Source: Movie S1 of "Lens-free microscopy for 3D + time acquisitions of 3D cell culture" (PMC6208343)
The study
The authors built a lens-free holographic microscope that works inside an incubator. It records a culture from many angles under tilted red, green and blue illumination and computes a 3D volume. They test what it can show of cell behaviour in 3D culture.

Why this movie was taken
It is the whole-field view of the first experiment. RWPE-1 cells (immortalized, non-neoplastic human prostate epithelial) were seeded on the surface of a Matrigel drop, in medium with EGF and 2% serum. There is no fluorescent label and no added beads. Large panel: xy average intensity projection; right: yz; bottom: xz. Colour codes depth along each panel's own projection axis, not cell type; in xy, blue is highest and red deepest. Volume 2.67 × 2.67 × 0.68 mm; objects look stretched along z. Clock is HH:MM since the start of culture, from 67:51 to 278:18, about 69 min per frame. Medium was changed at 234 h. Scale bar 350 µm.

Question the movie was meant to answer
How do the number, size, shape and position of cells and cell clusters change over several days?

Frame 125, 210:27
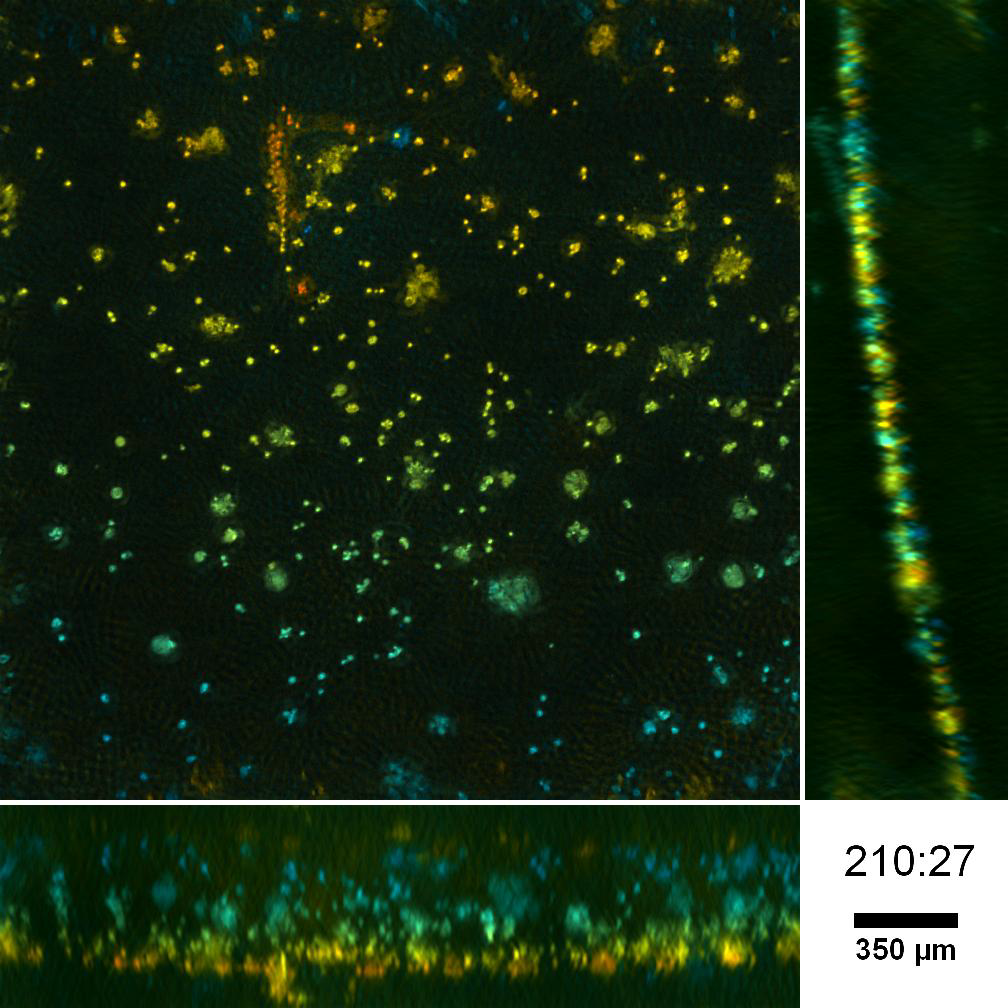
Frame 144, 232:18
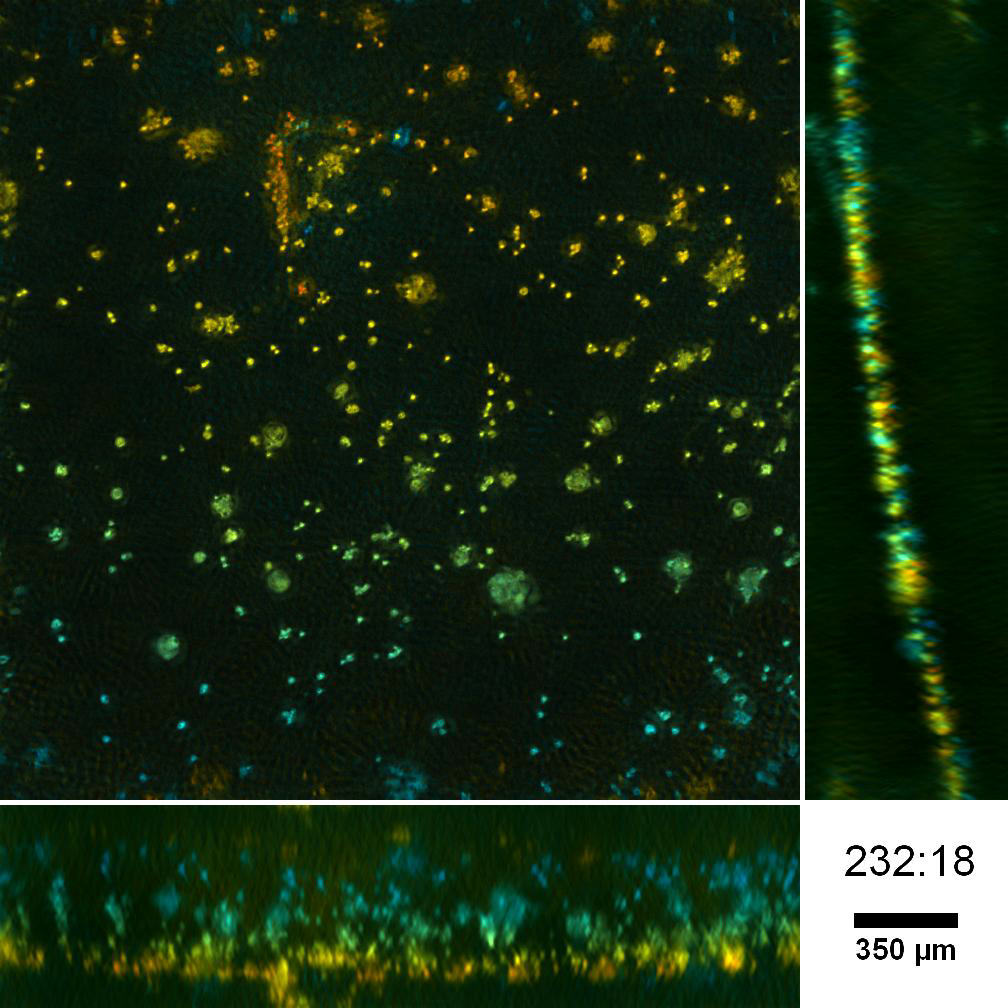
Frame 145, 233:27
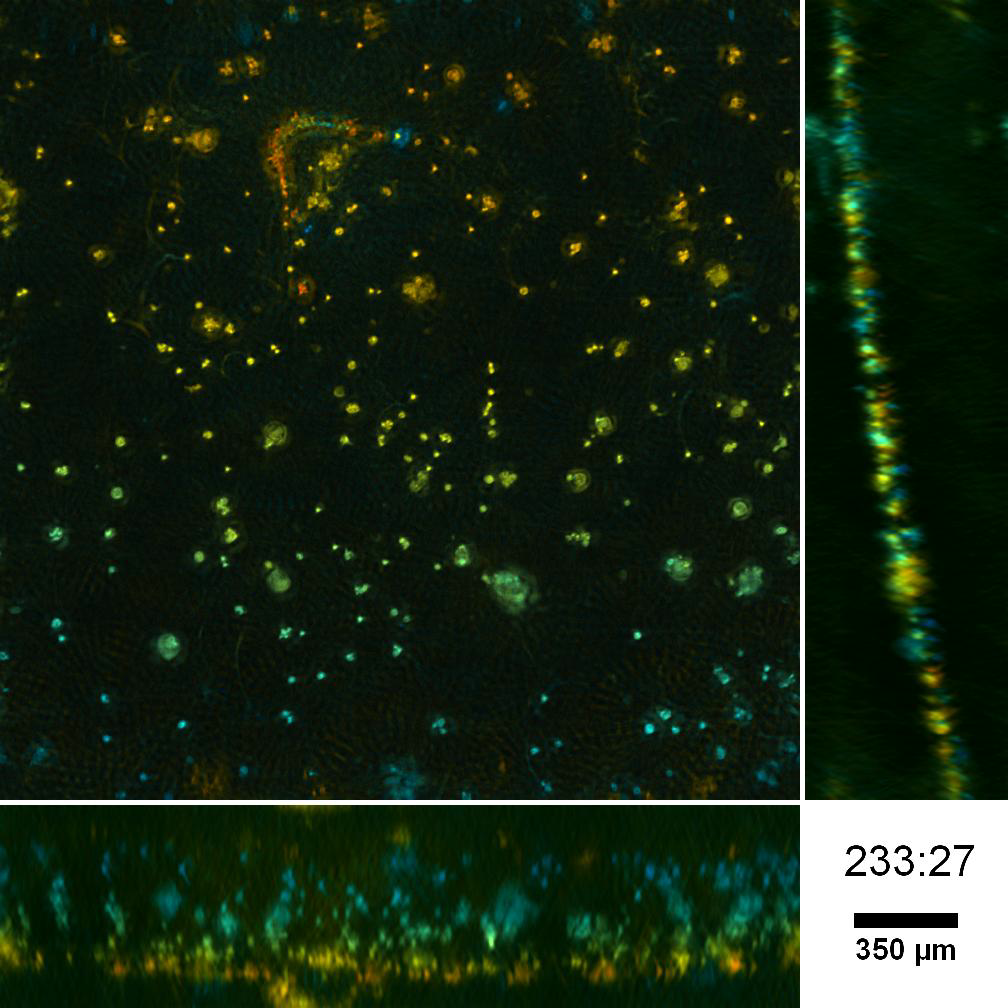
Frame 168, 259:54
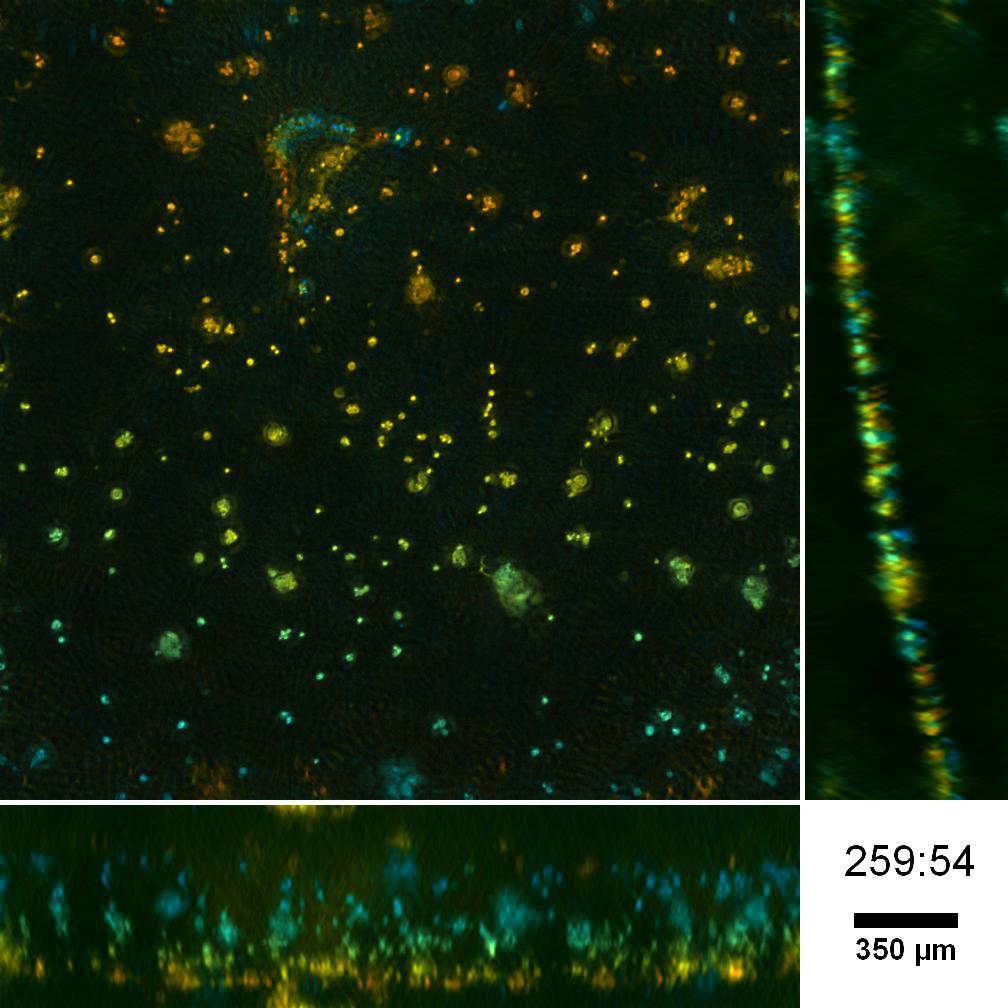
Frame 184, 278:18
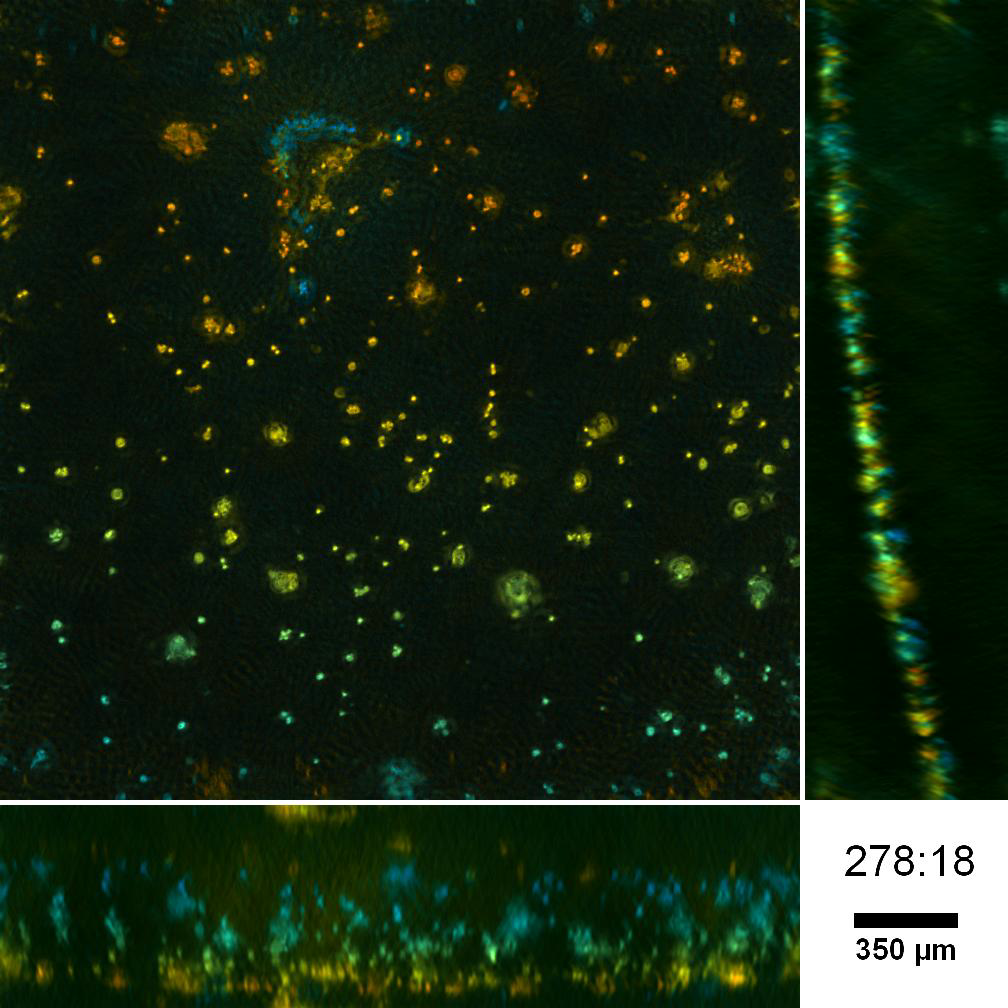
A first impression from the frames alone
A trimmed spheroid rebuilds a one-sided spray of bright bodies in a largely cleared neighbourhood. Seen: the cluster shrinks from about 140 to 80 µm, then reaches about 155 µm mostly between 238 and 247 h. Bright bodies appear mainly on one side of a dimmer core, with few separate neighbours left nearby. This favours emission or spreading from the core over recruitment. Inference: the core may polarize collectively and release or extrude cells, perhaps toward gel less altered by earlier occupancy. Flattening of existing cells or extrusion of dying cells could look the same.

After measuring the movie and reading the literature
A stripped cell cluster re-extends on one side
After a medium change stripped two thirds of the area from one prostate-cell cluster, the remaining core gained new bright bodies on its stripped side within hours, the first with no visible neighbour to supply it; four other clusters stripped by more than half did not clearly rebuild.

The test that would settle this, following each body continuously in 3D with nuclear labels, cannot be run on an hourly, unlabelled projection. And the event is rare: of five clusters that lost more than half their area at the medium change but kept a core, only this one clearly rebuilt; the others were smaller.

What is seen is clear. The cluster lost its ragged outer part in one frame gap: area fell from 10,776 to 3,815 µm² and length from 156 to 78 µm. The dimmer lower-left part remained, now compact. Two frames later one bright body, about a cell wide, stood some 17 µm from where the core edge had just been. The core moved left about 33 µm, leaving it detached, while fixed cells moved about a pixel. The body became two by 239 h and three by 241.5 h; the core then returned and joined them. Length peaked near 165 µm at about 253 h; area recovered to about 70%. Signal on that side rose about fourteenfold while two control objects stayed flat.

Where did the bodies come from? For the first, no free cell lay within about 95 µm beforehand, apart from a faint dot that stayed, and the nearest cells never left. Neighbour counts held steady during regrowth. This favours the core over recruitment, as the reader said. Against it, core brightness did not fall as the spray grew, the third body arose on the outer side, and bodies two and three have no traced source. Flat cells left behind in the gel and then rounding up are the main rival.

The reader proposed growth toward less-occupied gel. That is not supported: after joining, 68-88% of new area lay inside the old footprint, against 24-45% for rotated copies. But this is one cluster; 3-14% of rotations match it, and the two earliest frames do not separate (17% and 61%). One-sidedness was also not new: bright bodies lay lower left at frames 60-80 and upper right before stripping. The new bodies look deeper than core and neighbours by hue, with yz gain agreeing in sign; the xz comparison did not help.

No opened movie repeats the event. The paper, in Figs 2 and 3 and the supplement, reports detachment at the medium change and, for other clusters, expansion, reabsorption and ejection. Footprint-guided return is known for single MDCK cells. What is left as new is one cluster's one-sided re-extension after partial stripping; its cause is untested.

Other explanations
1. Cells left flat in or under the gel on the stripped side become visible as they round up: 0.22. For: position inside the old footprint, greater depth, faint dot at (731,257), bodies multiplying outside the core. Against: residual on the bare patch at 145-146 is only 1.6-3.3 grey levels, near blank values; but a flat cell might be invisible here. 
2. Recruitment of free or settling cells: 0.10. For: many cells were dislodged and streaks are seen at 145. Against: no visible donor within ~95 µm; new isolated bodies across the field are no more common after the change (0.75 per frame at 147-154; 0.93 at 110-139), none at 147-154 >100 µm from other material. That detector missed the body studied here, being blind beside a core, so it tests settling on open gel only. 
3. Death or extrusion of dying cells: 0.05. Bodies persist to frame 184; no death reporter. 
4. Reconstruction or display artefact: 0.03. Controls flat, fixed cells steady.
Division may contribute; one to three bodies in ~6 h is too fast for division alone (inference).

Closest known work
Nearest: PMC6208343 (source, opened): same culture; expansion/contraction, branches extended and re-absorbed, ejection of small clusters. Left as new: partial stripping followed by one-sided re-extension, in 1 cluster.
PMC8257581 (opened, selected passages): single MDCK cells leave long-lived footprints that attract later motion, also on substrates conditioned by removed cells. Same idea as return to old ground; differs in single cells, fibronectin patterns, no cluster or Matrigel.
PMC8550756 (opened, selected passages): MCF10A aggregates moved from Matrigel to collagen break symmetry with local proliferation, over days; different matrix and trigger.
PMC6514079 (opened, selected passages): chicken gut organoids migrate, rotate and fuse in Matrigel; no stripping.
PMC9463449 (opened, selected passages): RWPE-1 spheroids described as largely homogeneous; no stripping seen.
PMC3972096 (opened by keyword, no matches). PMC10514509 (airway organoids repair laser damage): abstract opening only, not opened.

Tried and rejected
Field-wide detector of new bodies: no excess after the change, but blind beside cores. xz columns for depth: the left-right offset did not grow (48 µm at 147, 18-40 µm at 157-168) and other cells share the columns, so it neither supports nor tests the depth claim. Summed brightness as mass: core flat while the right side rises. Other trimmed clusters as replicates: no clean rebuild; several large table entries, including (199,142), are merged objects and (677,207) is probably a linking change. Orange tint right of the core at 145-148: compression blocks, no clear luminance behind.

